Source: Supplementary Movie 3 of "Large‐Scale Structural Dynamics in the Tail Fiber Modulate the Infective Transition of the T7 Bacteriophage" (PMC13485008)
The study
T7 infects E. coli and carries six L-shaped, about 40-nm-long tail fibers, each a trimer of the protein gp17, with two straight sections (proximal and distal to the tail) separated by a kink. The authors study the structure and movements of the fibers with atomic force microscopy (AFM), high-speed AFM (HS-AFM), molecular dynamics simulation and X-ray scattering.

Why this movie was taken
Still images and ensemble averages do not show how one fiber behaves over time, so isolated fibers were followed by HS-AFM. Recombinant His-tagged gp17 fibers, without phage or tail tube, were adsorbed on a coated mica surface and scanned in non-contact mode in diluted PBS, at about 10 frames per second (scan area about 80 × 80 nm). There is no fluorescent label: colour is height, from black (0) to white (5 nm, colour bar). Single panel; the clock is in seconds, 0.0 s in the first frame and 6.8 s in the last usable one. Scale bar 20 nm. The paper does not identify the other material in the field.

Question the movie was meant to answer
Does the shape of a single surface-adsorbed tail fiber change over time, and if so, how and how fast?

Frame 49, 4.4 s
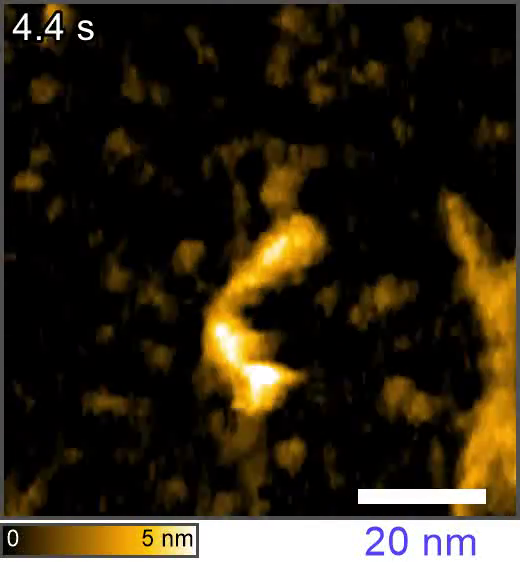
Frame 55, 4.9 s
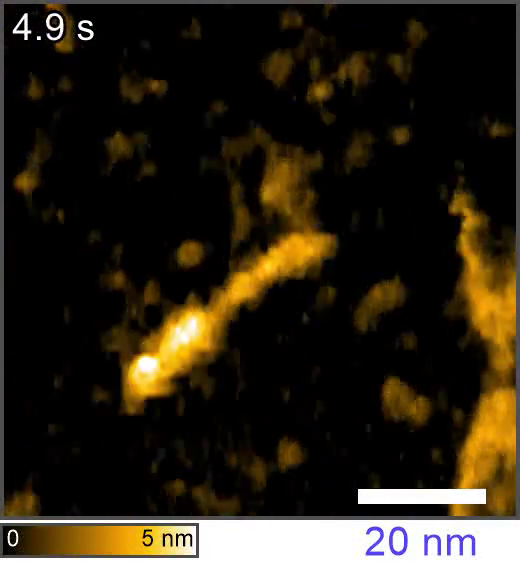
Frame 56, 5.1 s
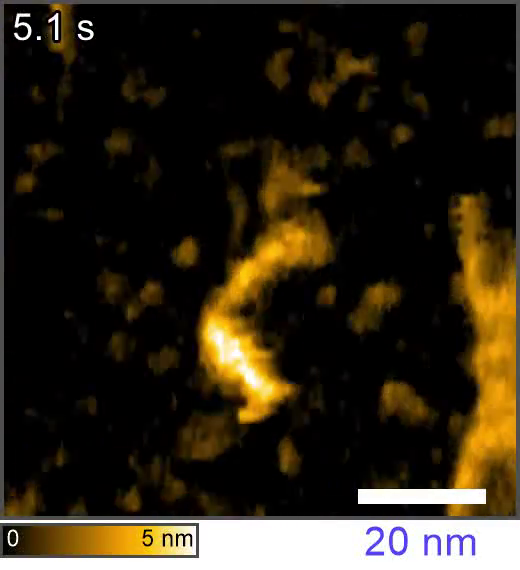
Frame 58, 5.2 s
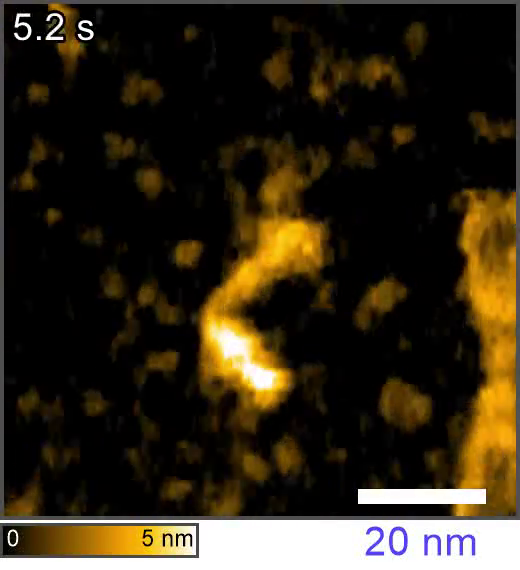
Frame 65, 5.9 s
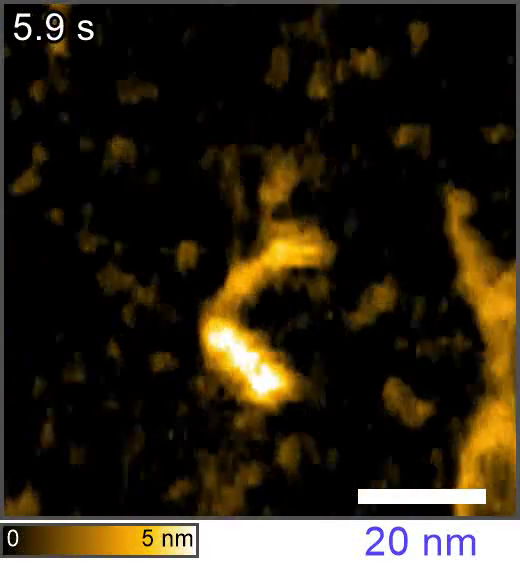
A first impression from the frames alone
The straight state is imaged cleanly, so it looks like a held second state rather than a blurred moment of a freely swinging arm. Seen: the straight fiber is continuous across all scan lines, without the flat cuts, streaks or doubled ends that mark the short arm in many bent scans (1.4, 2.9, 3.1, 5.1 s). Established: an unrestrained rod of this size in water reorients far faster than one scan. Inference: the thick arm stayed still while its lines were scanned, so the fiber probably hops between surface-held states, with adhesion setting the dwell times. The apparent timescale would then not be that of the hinge in solution.

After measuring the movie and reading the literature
Straightened virus fiber looks held, not swinging
In the one scan of 51 where a T7 tail fiber appears straight, its thick arm stayed still to within about a degree for roughly 25 thousandths of a second, so it was not swinging freely; what held it is untested, and most scans of the bent fiber are just as still.

The cause cannot be tested here: no coating, salt or scan-force series and no raw trace/retrace lines are available, and the event was seen once.

A T7 tail fiber lying on coated mica is bent almost at a right angle in 50 of the 51 separate scans of this movie. In one, at 4.9 s, it is straight: 170° by my measurement, 171° in the paper's Figure 5, with about 88° before and after. The first reader saw that this straight fiber is cleanly drawn and inferred that the thick arm was held still rather than caught in mid-swing.

The core is right for that one scan. The centre of the thick arm, followed line by line, departs from smoothness by 0.39 nm. Shuffling lines between scans gives 2.3 nm, and 1° of added random swing gives 0.82 nm, so the arm moved less than about 1° between lines. The bent position was empty in every band tested. From the tip speed in Methods the arm stayed put for about 25 ms; the neighbouring scans cap the visit at about 0.25 s. A free rod of this size turns in microseconds (inference), so something held it. The surface is the obvious candidate, untested.

Several results go against the wider claim. The straight scan is not specially clean: 11th of 51 by jitter, mid-table by straightness and edge jumps, with a ledge and cut fragment at its tip. One of the reader's contrast scans (5.1 s) is itself of average smoothness. So stillness is the rule in both postures. One visit cannot define a second state, and 0 of 307 scans of Movie S2 was cleanly straight; some partly opened arms there were clean, the most extreme mostly torn, and my metric passed one torn-looking scan. Halting anywhere on sticky mica fits at least as well, and the tip may have pushed the arm.

The authors report the event, say the surface kinetically traps fibers at smaller angles, and note that AFM and simulation time scales differ. I found no within-scan analysis or held straight posture in the text read; the Fig. S4 image would not open. The general caution is in print for laminin, another trimeric coiled coil, more flexible on bare than on APTES-coated mica. What is left as new is one line-by-line measurement on one scan. A new case of a known kind, of modest interest.

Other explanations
1. Tip-driven displacement with friction holding the arm. For: torn arms in several scans; tip disruption of biotin-streptavidin bonds is documented. Against: the straight arm is not dragged along the fast axis and it returns. Not separable here; 0.4 that the tip contributed.
2. Straight is an intrinsic long-lived hinge state. For: AlphaFold predicts a straight fiber. Against: MD relaxes it to an L in about 300 ns and the paper calls the hinge soft, under 10 kT. 0.15.
3. Freely swinging arm that happened to look straight. Shuffle and jitter controls speak against it. 0.05.
4. Imaging artefact or splice. Against: neighbouring particles and the thin arm stay in place and the bent zone is empty. 0.03.
5. Arrest anywhere on sticky mica rather than a defined second state. For: clean partly opened scans in S2 and no second straight scan. If the arm was held, this form is at least as likely as two states (0.6).
Likelihoods overlap, because 1 and 5 can both be true.

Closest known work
PMC10888245 (opened, passages) is the nearest outside paper: laminin-332, another trimeric coiled coil, switches between straight and bent about a hinge under HS-AFM; it says surface attachment may influence transition speed and frequency, and that the protein is more flexible on bare mica than on APTES-mica. Same general caution, with the substrate comparison missing here; different protein. PMC13485008 (source, opened): same event and surface trapping of the bent posture. What is left as new is only the line-by-line evidence that this one straight arm was still, with bounds of about 25 ms and 0.25 s. PMC7496922 (opened, passages): tip disrupts binding, supports the tip rival. PMC4785793 (opened, passages): flexible condensin arms; different system. PMC7592071 and PMC10717842 (listing only): time differences within HS-AFM frames; electrostatic placement on substrates.

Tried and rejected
Raw scan-line pitch from row periodicity: swamped by 8-px compression blocks, so line height was estimated from tip speed. Line-level visits to the straight position in bent scans: none above 1.5 nm. Counting straight visits in S2 by arm orientation: most extreme orientations were torn scans, not straight arms. Supplement images: not available. 'Unusually clean straight scan' rejected by rank.

